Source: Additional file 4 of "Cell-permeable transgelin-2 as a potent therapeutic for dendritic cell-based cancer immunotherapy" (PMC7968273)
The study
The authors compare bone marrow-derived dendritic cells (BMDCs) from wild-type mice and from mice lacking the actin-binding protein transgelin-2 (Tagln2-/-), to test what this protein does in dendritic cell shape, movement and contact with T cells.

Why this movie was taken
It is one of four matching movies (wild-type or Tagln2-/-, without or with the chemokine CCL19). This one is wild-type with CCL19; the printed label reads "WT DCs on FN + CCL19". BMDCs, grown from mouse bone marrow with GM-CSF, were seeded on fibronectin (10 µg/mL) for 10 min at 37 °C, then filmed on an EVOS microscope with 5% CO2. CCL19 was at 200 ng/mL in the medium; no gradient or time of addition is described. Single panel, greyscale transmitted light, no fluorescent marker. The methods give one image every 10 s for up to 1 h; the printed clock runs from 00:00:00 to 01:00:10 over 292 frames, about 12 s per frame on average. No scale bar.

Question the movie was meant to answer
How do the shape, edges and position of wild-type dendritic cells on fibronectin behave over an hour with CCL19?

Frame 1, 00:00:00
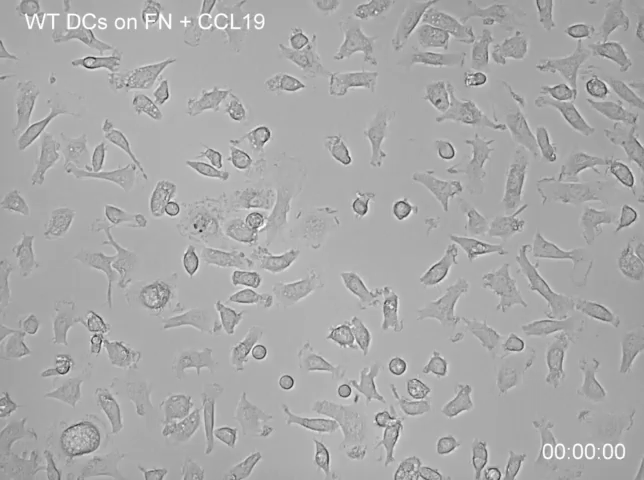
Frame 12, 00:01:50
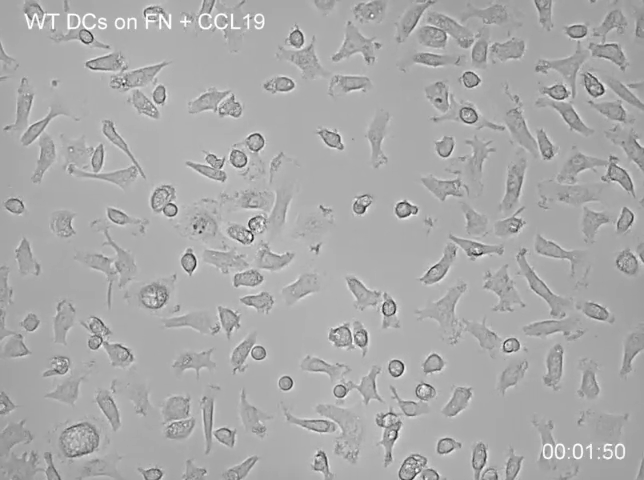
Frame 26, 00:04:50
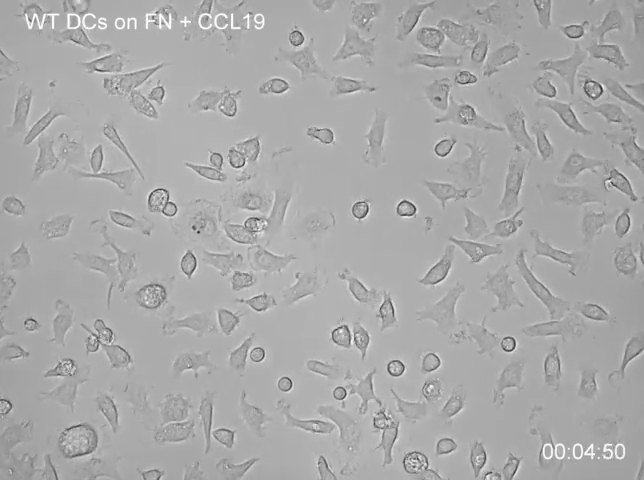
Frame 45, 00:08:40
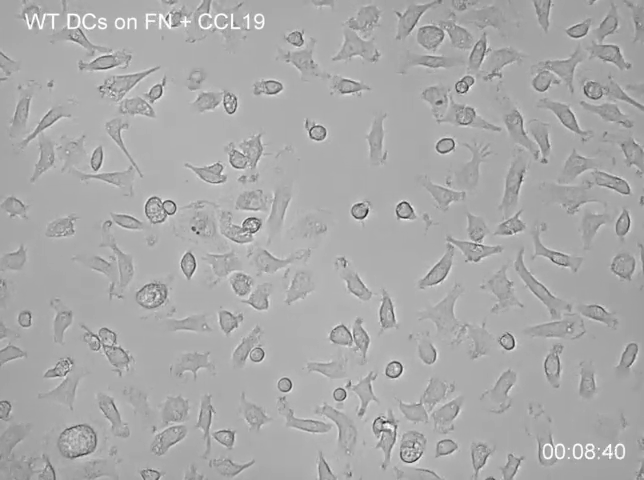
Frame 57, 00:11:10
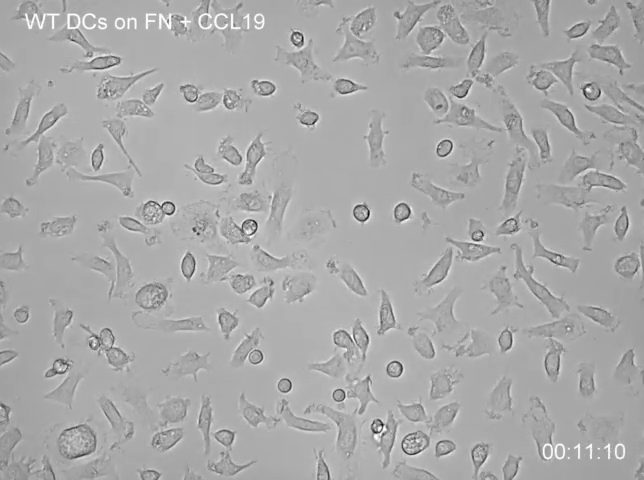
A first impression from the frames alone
A possible shared contraction in the first two minutes that recovers by about five minutes. Seen: between 00:00:00 and 00:01:50, cells of different kinds pull in together. Angular cells compact, the flat cell under the bright round one shrinks into knobs, and the nearly invisible margins of the broad flat cells collapse into dark folds and scattered fragments. By 00:04:30 to 00:04:50 several have respread and the flat margins have smoothed. Later rounding is out of step. Inference: this could be a transient actomyosin response to CCL19 exposure, or to handling, medium flow, temperature or the start of illumination. The notes treated these as separate events. A focus or contrast change after frame 1 could exaggerate the effect.

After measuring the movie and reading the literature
Dendritic cell edges ruffle as filming starts
In the first two minutes of two films labelled CCL19, shot in one run, about four fifths of the cell-containing image area changes shape faster than later, with edges that look ruffled, whether or not the cells have transgelin-2; the cause is untested.

What is missing comes first. These films have no frames before CCL19 was added, no vehicle run and no actin marker, so the cause cannot be tested. I counted image tiles, not ruffling cells.

When the main film opens, the dendritic cells are already spread on fibronectin. Over the next minute, in every crop I inspected, some cell margins become restless: faint edges fold into dark fans and strips, angular cells grow knobs, and a few cells show vacuole-like rings. By three to five minutes most are smooth. The first reader saw this but called it contraction. It looks more like ruffling. Of 17 isolated cells tracked, 5 are below 85% of starting area at about two minutes, and median area is 0.96. A mild dip to 0.93 follows, and broad flat cells could not be tracked, so some contraction is possible.

Contrast peaks in the same frames and moves in step with a second film (r=0.86 after frame 40), so part of the darkening is instrumental. With drift and local gain removed, shape change in frames 2-9 is 1.26 times baseline, raised in 80% of 312 tiles, and no later window matches it. A later contrast bump gives no burst, and empty background in the main film is steady. Against this, two quiet round cells also rose, so focus may add to the signal.

The second film is labelled Tagln2 KO + CCL19, although captioned wild type without CCL19. One of its frames sits in the main film as frame 138, so both came from one run. It shows the same burst: 1.27, 79% of tiles. The other two films, whose labels I could not read, show none after correction (0.90, 0.93), but without correction they also start high (1.20, 1.08). Their absence is therefore a weaker result than the burst itself.

CCL19 is a reasonable candidate: its signals rise in 2-5 minutes (Fig. 2e), and rapid CCR7-driven extension and endocytosis are known. But treatment and run are the same variable, and flow from handling can trigger similar transients in other cells. The equal burst in knockout cells, whose CCR7 signals are weaker, may mean the trigger is not CCR7.

The source does not plot this. I read it as a probable short ruffling burst of a familiar kind, seen in one run, cause unresolved.

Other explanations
1. Shared contraction (first reader): tracked areas change by 0-4% in two minutes, 5 of 17 cells are below 0.85 at +11; later starts overlap. A mild dip (0.93) follows at about 3 min and flat cells were not measured. Probability as main event 0.1.
2. Focus or contrast settling: present and shared (r=0.86); raised signal at round cells is for it. Against it as sole cause: gain-removed measure, contrast-bump control 0.97 and 0.93, new folds visible. 0.2.
3. Handling, flow, cooling or light onset: fits a field-wide, genotype-independent start. The other two films, presumably handled alike, lack it when corrected, but mixing in CCL19 may add flow only in the treated run. Brief shear flow triggers chemoattractant-like transients in Dictyostelium. 0.4, not exclusive of CCL19.
4. Tail of spreading on fibronectin: F-actin peaks at 2 min and falls by 10 min (Fig. 2d), about half as high in knockout; cells had about 10 min already and the other films should share it. 0.1.
5. Compression or registration: main-film empty pixels not raised, drift similar; second-film empty pixels slightly raised, far below the field value of about 3. 0.05.

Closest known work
Nearest opened: PMC7174648, review of CCR7 in dendritic cells: CCR7 regulates cytoarchitecture, endocytosis and speed through actin; it cites Yanagawa and Onoe 2002 (CCL19 induces rapid dendritic extension) and 2003 (CCR7 ligands induce rapid endocytosis with Cdc42 and Rac activity). Same ligand and cell type. Those two primary papers were not opened, so their kinetics are unchecked. What is left as new: the two-minute, field-wide time course and its equal size in Tagln2-/- cells, in one run.
PMC4310286 (opened): M-CSF on starved macrophages rapidly induces irregular ruffles that close into macropinosomes. Same kind of event; other cell and ligand.
PMC8415421 (opened): uniform chemoattractant or brief shear flow gives a transient global response in Dictyostelium; supports the flow rival; other organism.
PMC8033042 (opened): DC migration in gradient or uniform CCL19; no early ruffling in the passages read.
PMC7968273 (source, opened): CCL19 signalling by 2-5 min, reduced in knockout; no live ruffling measure.

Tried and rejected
Raw contrast SD: follows a shared instrument change. Fixed-threshold area: rises with contrast. Uncorrected tile activity: raised early in all four films (1.44, 1.45, 1.20, 1.08), so it does not separate them. Whole-frame normalised difference: drifts, and is higher late than early in the main film. Shared contraction: not supported by cell areas. Lowest-contrast tiles as background: their activity rose too; replaced by truly empty pixels. Round cells as static control: rose, inconclusive. Reading labels of MOESM3 and MOESM5: failed.

